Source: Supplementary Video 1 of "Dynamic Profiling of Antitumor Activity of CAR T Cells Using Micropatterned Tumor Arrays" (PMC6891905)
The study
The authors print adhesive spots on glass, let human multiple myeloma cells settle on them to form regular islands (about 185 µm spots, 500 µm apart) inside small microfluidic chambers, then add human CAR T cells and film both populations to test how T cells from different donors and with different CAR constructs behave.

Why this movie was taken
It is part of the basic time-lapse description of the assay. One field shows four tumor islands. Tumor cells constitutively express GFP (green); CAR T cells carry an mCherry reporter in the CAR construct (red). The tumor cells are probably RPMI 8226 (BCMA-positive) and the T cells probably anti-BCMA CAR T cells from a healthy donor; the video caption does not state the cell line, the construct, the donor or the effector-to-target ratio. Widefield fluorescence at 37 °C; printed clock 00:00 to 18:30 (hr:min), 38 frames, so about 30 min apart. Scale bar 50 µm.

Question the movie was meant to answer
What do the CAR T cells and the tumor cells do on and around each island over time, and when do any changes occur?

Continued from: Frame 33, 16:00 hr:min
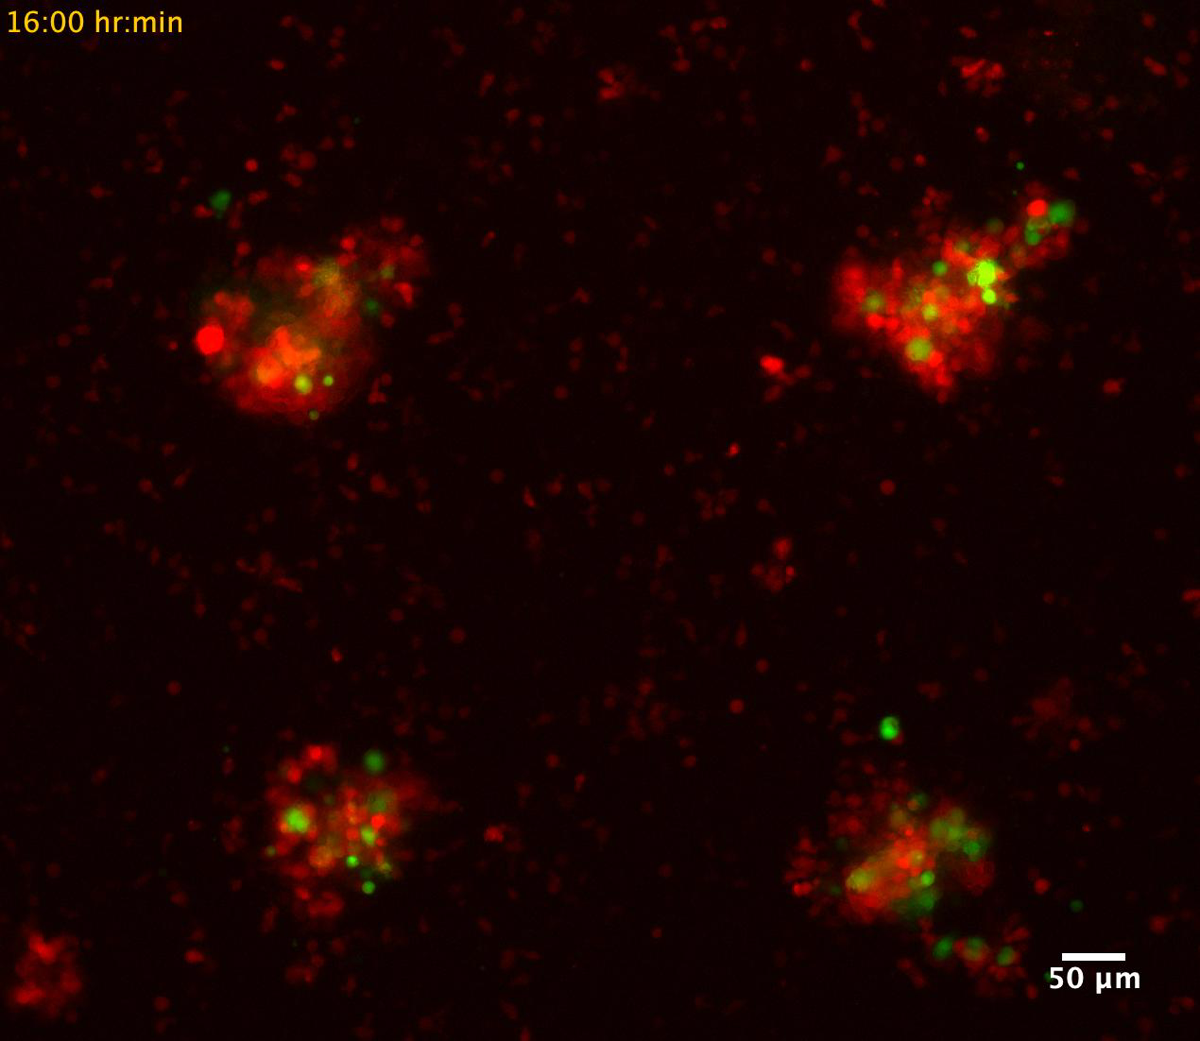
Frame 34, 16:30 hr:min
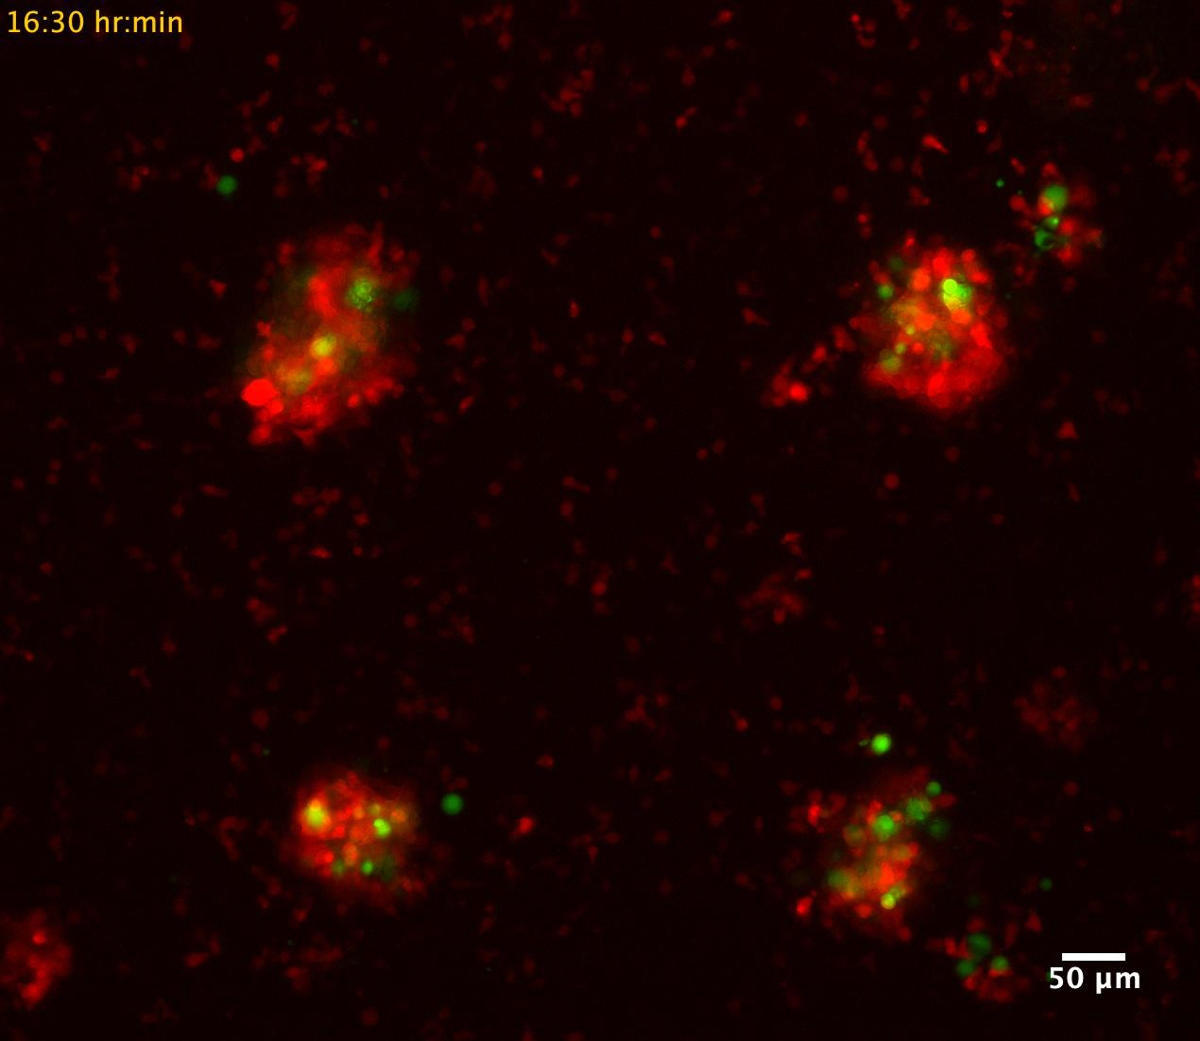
The T cells have lost the link they had just rebuilt: the upper-right aggregate snaps off its neck and rounds up while the satellite sits apart again, so the reconnection I described was brief. Contraction of the main mass probably outpulled the few cells in the bridge. T cells now line its lower and outer flank densely, and others string out toward it from a small group nearby, possibly the next recruits. In the satellite, one tumor cell is crescent-shaped beside a small bright GFP body, consistent with injury, though an overlapping T cell could also carve that outline.

The upper-left aggregate absorbs its side lobe and lengthens to about 190 µm. The lower-left one tightens as a round GFP-positive cell appears about 25 µm outside it with no T cell visibly attached, probably squeezed out or released alive. The small GFP bodies I noted at both lower rims are no longer distinct there; clearance, loss of GFP or re-engulfment could explain this. The lower-right satellite gathers from a chain into a clump, its tumor cells still GFP-positive.

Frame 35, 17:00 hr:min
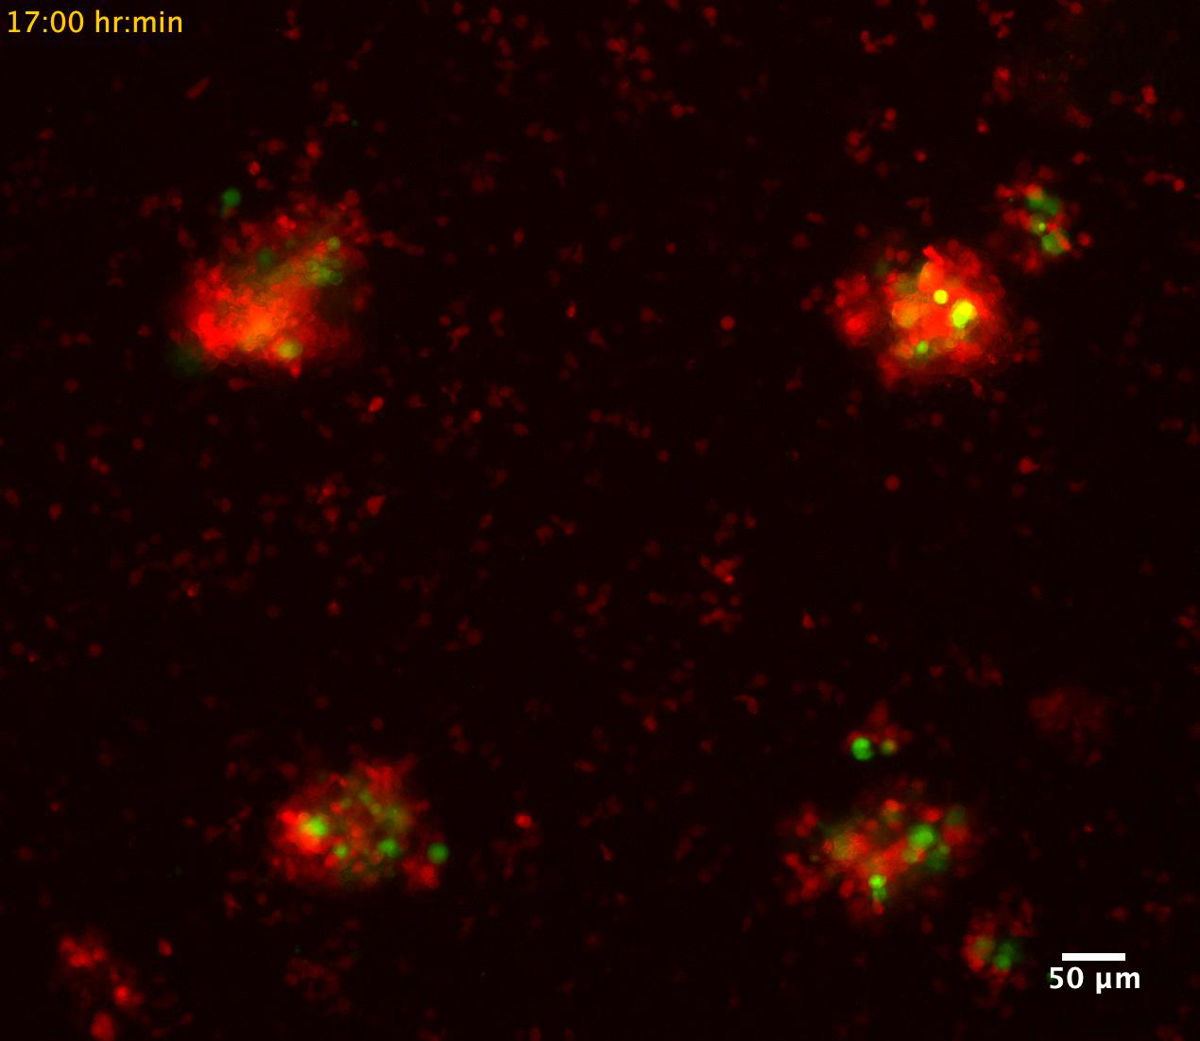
The T cells are still hauling whole aggregates across the surface and gripping tumor cells that had escaped. The upper-left aggregate shifts roughly 55 µm toward its GFP-positive outlier, probably by collective T cell traction on a mass barely anchored to its spot. Its mCherry merges into a dense core with few sharply defined GFP cells, consistent with cumulative killing, though overlying T cells and defocus could hide survivors.

The small T cell group beside the upper-right aggregate is gone and a T cell-rich lobe has appeared on that flank, so it most likely joined as a packet, as I suspected. The round tumor cell released from the lower-left aggregate is now at its rim beside T cells and still GFP-positive, which fits live recapture. The lower-right aggregate widens, and its upper outlier is now a pair of GFP-positive cells with T cells attached. The bystander T cell cluster loosens into smaller groups, still without joining, so its cohesion is reversible.

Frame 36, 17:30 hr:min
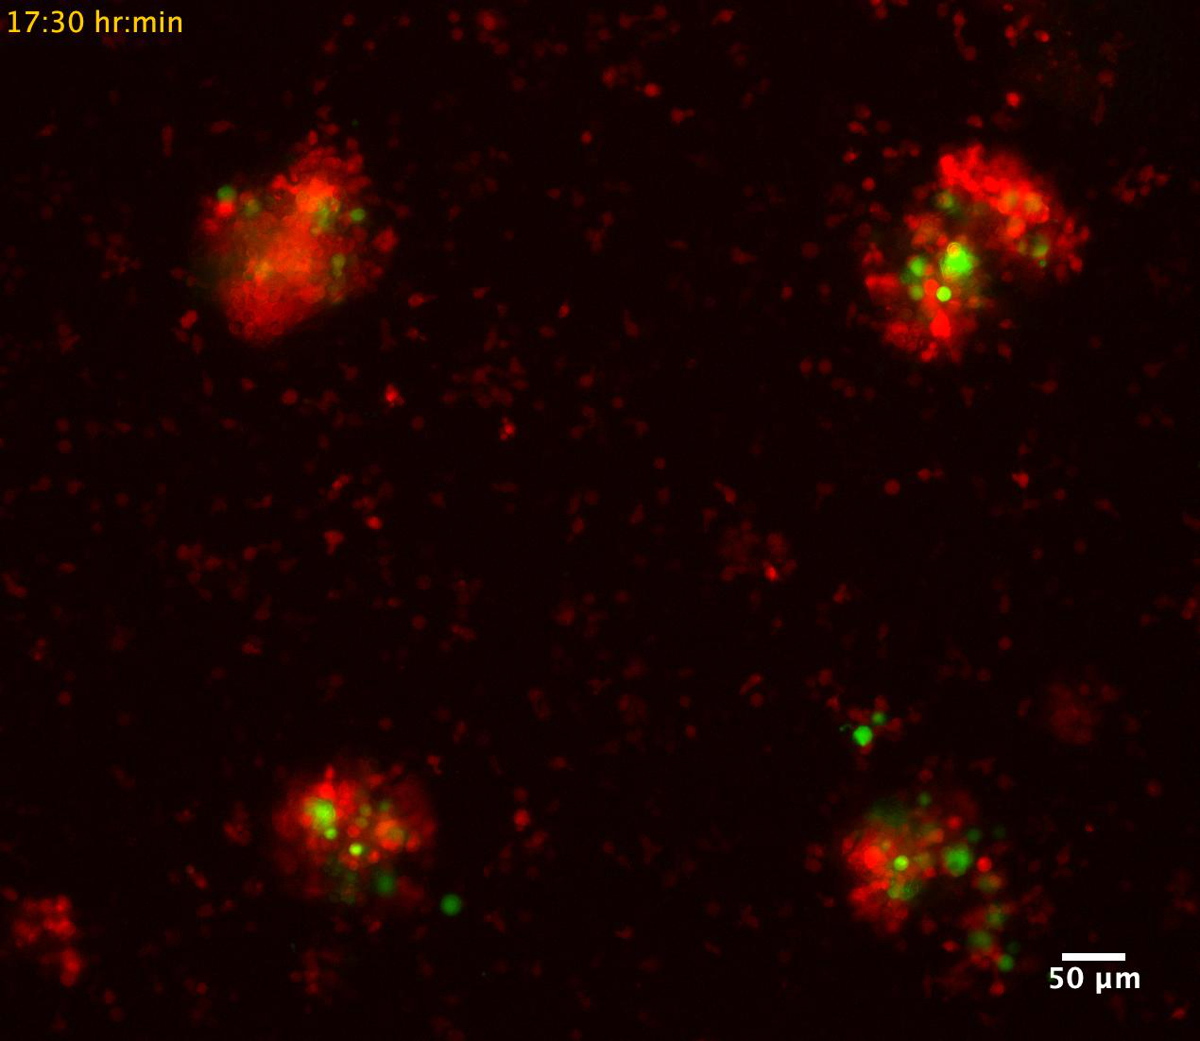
The T cells are now pulling satellites and outliers back into their parent aggregates, about an hour after the upper-right link snapped. There, the main mass and satellite join into one bent aggregate, with a dense mCherry band covering the satellite's side. T cells from the main mass probably spread onto it, though fresh recruits could contribute. The lower-right aggregate becomes more compact while a chain of GFP-positive cells and T cells ties it to its satellite. The upper-left aggregate advances roughly 40 µm and brings its GFP-positive outlier to its rim. Its interior stays diffuse, with the few distinct tumor cells mostly marginal, so partial killing remains likely but hidden survivors cannot be excluded.

The recapture I inferred at the lower-left was brief at best: a similar GFP-positive cell now lies farther out with no T cell visibly attached, so rim contact did not secure it. Above the lower-right aggregate, one outlier has a faint GFP wisp, possibly blebbing, but its body remains bright. The bystander T cells regroup near the field edge.

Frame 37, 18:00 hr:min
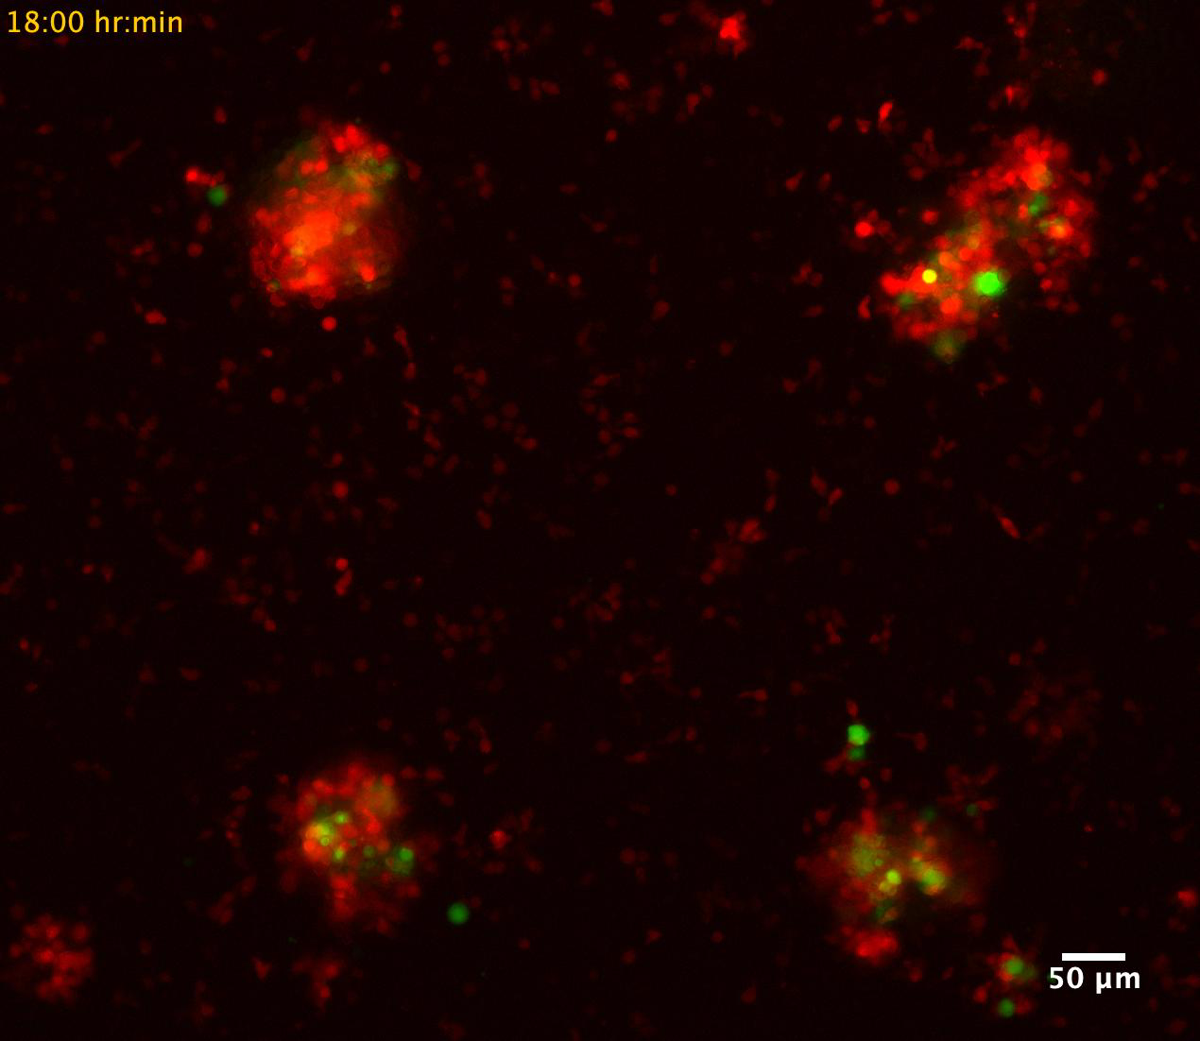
The T cells are strengthening one link while others fail. In the upper-right aggregate, mixed T cells and tumor cells now fill the former bend, making a nearly straight body about 220 µm long, and the dense mCherry band over the satellite loosens into separate T cells. Fewer distinct GFP-filled cells remain there, which fits cumulative killing, though cells turning out of focus or under T cells could also explain it. One small, round cell now carries overlapping GFP and mCherry, probably from stacking.

The upper-left aggregate rounds up and moves roughly 35 µm away from its GFP-positive outlier, leaving it outside with T cells attached, so bringing it to the rim did not secure it. The lower-right chain also parts, isolating a satellite of GFP-positive cells.

The wisp on the upper outlier there is gone and its body remains bright, weakening my blebbing suggestion. The lower-left escapee also keeps its GFP, with just one faint T cell beside it; the bystander cluster stays separate.

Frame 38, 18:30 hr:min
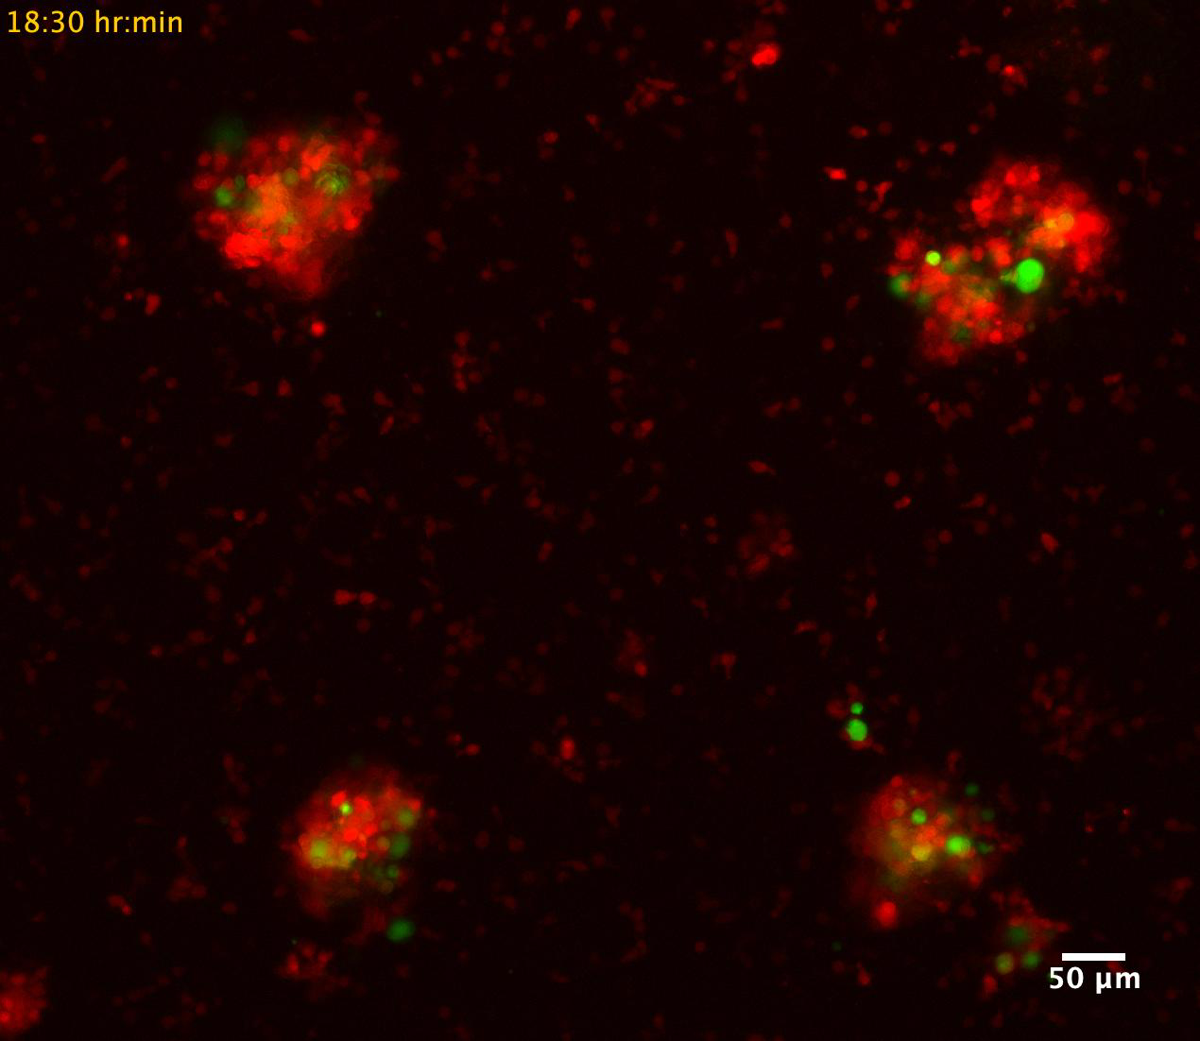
The T cells end the movie still remodelling the tumor, with killing incomplete on all four islands: about 28–35% of each island's starting GFP remains. The upper-left aggregate spreads from roughly 120 to 160 µm toward its GFP-positive outlier and again brings a GFP-filled cell, probably that one, among its marginal T cells. Dense T cells cover its core and few sharp tumor cells remain, consistent with cumulative killing, though hidden survivors are possible.

The upper-right aggregate bends again as a cleft reopens between its lobes, so the straightening I described was temporary. Its large GFP cell stays bright, and the small double-labelled cell loses much of its mCherry overlap, supporting stacking.

The lower-left escapee, if the same cell, returns to just outside its aggregate, perhaps pulled by nearby T cells. The lower-right aggregate compacts while its satellite keeps three GFP-positive cells. The outlier pair above it includes a small, round GFP body, perhaps a fragment or a cell seen end-on. The bystander cluster sits partly beyond the field edge and never visibly joins.

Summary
CAR T cells crawl to spot-bound myeloma cells, adhere to them and, if their CAR engages antigen, should release cytotoxic granules. At 00:00 each island holds dozens of separate GFP-filled tumor cells with T cells already at its rim. Over 00:30–06:00, T cells arrive singly and in clusters. From about 04:00 the islands lose their even outline, and by 06:30–09:00 T cells and tumor cells have contracted into dense mixed aggregates, probably through mutual adhesion and actomyosin traction that overcome the hold of the spot. Total GFP stays near its starting level until about 05:00, falls fastest between about 06:00 and 10:00, and reaches roughly half by 10:00–12:00. It then declines more slowly, to 28–35% at 18:30. The four islands follow this course almost in parallel. From 09:00 to 18:30 the aggregates move, stretch, fuse, split, and shed or recapture tumor cells, with more T cells joining around 15:30 and 17:00, and single T cells become more numerous between the islands in the last hours. Some GFP-positive cells remain on every island at the end.

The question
The movie answers most of this. T cell behavior is clear: contact at 00:00, accumulation within hours, island deformation from 04:00, compact aggregates by 06:30–09:00, then remodelling until 18:30. Tumor loss begins around 05:00, is steepest as the aggregates form, and slows after about 13:30 but stays incomplete. It does not follow T cell load: the upper two islands hold two to three times the mCherry of the lower two, yet the upper-right keeps about as much GFP (35%) as the lower-right (33%), and the upper-left about as much as the lower-left (both 28%). An isolated tumor cell above the lower-right island does not dim from 05:00 to 18:30, so bleaching is not the cause. GFP also falls by another third or more between 09:00 and 13:30, when the aggregates' footprints change little, so compaction alone is an unlikely explanation. Shading by T cells, stacking, 30-minute intervals and the lack of a death marker or CAR-negative control still prevent dating individual deaths or proving that the CAR caused them.

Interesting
1. T cells seem to recruit as clusters, while one cluster beside the lower-left island and a dimmer one between the two right-hand islands never visibly join. In tumoroid assays, T cells that engage targets draw in others through CCL3 and CCL4, and CAR T cells also use signals among themselves to converge (PMC7669268). Similar cues could act here, or the clusters may differ in activation. Confidence is moderate for group arrival and low for mechanism. Faster imaging with tracking, and blocking chemokine receptors such as CCR5 or LFA-1, would test this.

2. Mixed aggregates leave their printed spots and behave as contractile, mobile bodies, and GFP falls fastest as they form. Compaction could aid serial contact, shelter tumor cells inside, or exaggerate the loss by shading. I am confident of the movement and timing, but not of their purpose. CAR-negative T cells and confocal imaging would separate CAR dependence from general adhesion; myosin inhibition would test contraction, although it may also impair killing.

3. Some tumor cells stay GFP-positive through hours of T cell contact, and one lies outside the lower-left aggregate from 16:30, mostly with no T cell attached. Low antigen, lysis resistance, repair of sublethal damage or exhausted T cells are possible. Confidence is moderate for survival and low for cause, since identity across frames is uncertain. BCMA staining, a caspase reporter and T cell calcium imaging would help.

